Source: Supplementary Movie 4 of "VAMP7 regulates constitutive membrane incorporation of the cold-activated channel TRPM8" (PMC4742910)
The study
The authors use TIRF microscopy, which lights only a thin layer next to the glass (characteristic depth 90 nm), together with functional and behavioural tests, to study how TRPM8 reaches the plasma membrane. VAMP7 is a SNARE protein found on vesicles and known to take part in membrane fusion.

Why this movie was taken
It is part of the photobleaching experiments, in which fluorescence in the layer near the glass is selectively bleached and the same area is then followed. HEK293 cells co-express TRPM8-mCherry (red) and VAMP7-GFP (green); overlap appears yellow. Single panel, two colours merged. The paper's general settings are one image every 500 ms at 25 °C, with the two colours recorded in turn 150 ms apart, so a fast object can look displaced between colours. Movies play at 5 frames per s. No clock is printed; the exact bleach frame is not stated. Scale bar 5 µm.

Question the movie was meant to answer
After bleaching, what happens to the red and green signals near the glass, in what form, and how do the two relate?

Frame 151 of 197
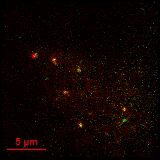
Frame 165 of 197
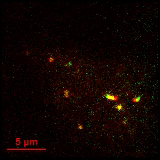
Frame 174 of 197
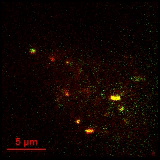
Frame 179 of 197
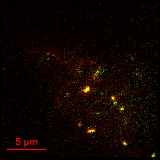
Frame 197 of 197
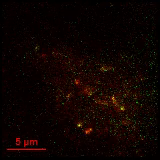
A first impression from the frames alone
A held carrier is displaced when a neighbour arrives and then recoils most of the way back. Frames: between 170 and 174 the held carrier shifts about 0.6 µm away from the elongated newcomer, is still displaced at 175, and by 179 has moved about 0.4 µm back, staying near its old site to 197. My earlier note recorded the shift but not the return. Inference: recoil suggests an elastic tether or a corral in cortical actin rather than sliding to a new anchor. The newcomer could have pushed it or disturbed a shared filament; coincidence cannot be excluded from one event.

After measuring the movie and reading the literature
Parked vesicle jumps aside, then returns home
In one movie, one vesicle carrying the cold sensor TRPM8 that had been parked for about 65 frames hopped 0.7 micrometre just after another vesicle appeared beside it and jumped back three frames later, but 48 other arrivals next to parked vesicles produced no such jump, so there is no support for pushing and springing back as a general behaviour.

The tests needed to show a push or an elastic tether either came out negative or cannot be run. Using one rule in all six movies, I asked whether a held carrier leaves, is seen displaced and returns after a bright newcomer appears within about 1 µm. Apart from the chosen event, it did so after 0 of 48 arrivals (47 in the other movies, 1 here). Held carriers were lost from their site after 3 of 48 arrivals, against 292 of 7,000 held-carrier frames without one: no clear excess. There are no labelled filaments, drugs or faster recordings here.

The movement itself is real, in one carrier in one cell. It arrived at frame 108 and stayed within about half a micrometre. At 173 a newcomer appears in red, about 0.7 µm away. At 174 the carrier is 0.70 µm from its last place, sits there for three frames, and between 176 and 177 jumps back, settling 0.49 µm from the displaced point. These are its two largest steps of 89, in both colours. Drift and a second spot lighting up are excluded. It ends 0.21 µm from its immediately preceding spot and 0.07 µm from its mean in 139-161; that older reference was picked afterwards.

Several measurements oppose elastic recoil. The displaced position is flat and is lost in one step while the newcomer stays still. The direction is 35-37° off the contact line. The carrier was already wandering before the newcomer came, and a faint distant carrier also shifted at 174, in another direction. The signal falls by about a third on return, so a swap of carriers is possible. Figure 4c shows this cell, and matching its panels by eye gives about 2.2 s per frame. A hop of 0.7 µm then needs about 0.3 µm/s, below the paper's 0.58 µm/s on microtubules, and any recoil would be too fast to see.

In favour of a link, the two large steps follow the newcomer by 1 and 4 frames, and in this movie none of 408 no-arrival held frames shows the pattern. One event chosen after being seen cannot carry more.

The passages and figures examined, including Figure 4 and Supplementary Figure 5, do not report it. TRPM8 vesicle hopping between 0.4-0.8 µm domains is known (PMC2952625). What remains new is a single return close to an earlier site beside a newcomer. Seen: the hop and return. Untested: cause, anchor and motor.

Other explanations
1) Push plus elastic recoil from a tether or actin corral (first reader): about 12%. For: timing, near-exact reversal, return close to an older site, movement broadly away from the newcomer. Against: 0 of 48 other arrivals; flat plateau then abrupt return with no change in the newcomer; 35-37° off the contact line; any elastic relaxation is unresolved at about 2.2 s per frame.
2) Shared filament bent or dragged by the newcomer: included in the 20% above. For: same-frame change of the held carrier (and of a faint distant carrier) at 173->174. Against: no filament label; nothing in the newcomer changes at 177.
3) Swap of identity (one carrier leaves, others take its place): about 15%. For: slow sampling; signal 3157 (170-173), 3550 (174-176), 2222 (177-179), 2460 (180-197), a fall of about a third on return. Against: one round two-colour spot at all times, never two or none.
4) Newcomer split from the held carrier: about 2%. Held signal does not fall at 173-174 and the newcomer is brighter (about 5400).
5) Drift, focus or splice: about 1%.

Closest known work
PMC2952625 (opened, passages), the nearest: TRPM8 vesicles near the membrane in TIRF, confined in corrals of 0.4-0.8 µm radius for 2-8 s, and hopping from one to the next. Same: channel, method, hop size. Left as new: one much longer hold, return to near an earlier site, coincidence with a neighbour's arrival (n = 1).
PMC4895713 (opened, passages): moving early endosomes and microtubules support random motion of other organelles in a fungus. Ensemble effect, no displacement with return in what I read.
PMC3069964 (opened, passages): spring-like link between melanosomes and microtubules; motion perpendicular to the track during transport.
PMC6125338 (opened, passages): small-scale vesicle motion and myosin-II; actin caging mentioned.
PMC13680970, PMC13015778 (abstracts only): indirect organelle effects in plants; cargo moving with microtubules.

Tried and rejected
Stage drift, splices, second spot lighting up, fission. Repeats in five other movies: 16 detector candidates on 15 sites in about 10,600 held spot-frames; four viewed, none a clear repeat: Movie 3 at 218 and 237, Movie 1 at 38 (a faint spot with a brighter carrier coming beside it), Movie 6 at 70 (crowded merging cluster). The other 12 were not viewed. First arrival screen in this movie: no out-and-back jump among the others, but at 145 the neighbour was undetected for 3 frames and at 115 the nearest spot was 3.4-5.8 px off by the last two frames. Stricter arrival test with no-arrival comparison: negative. Numerical matching of Fig. 4c was not possible (a check printed nothing).

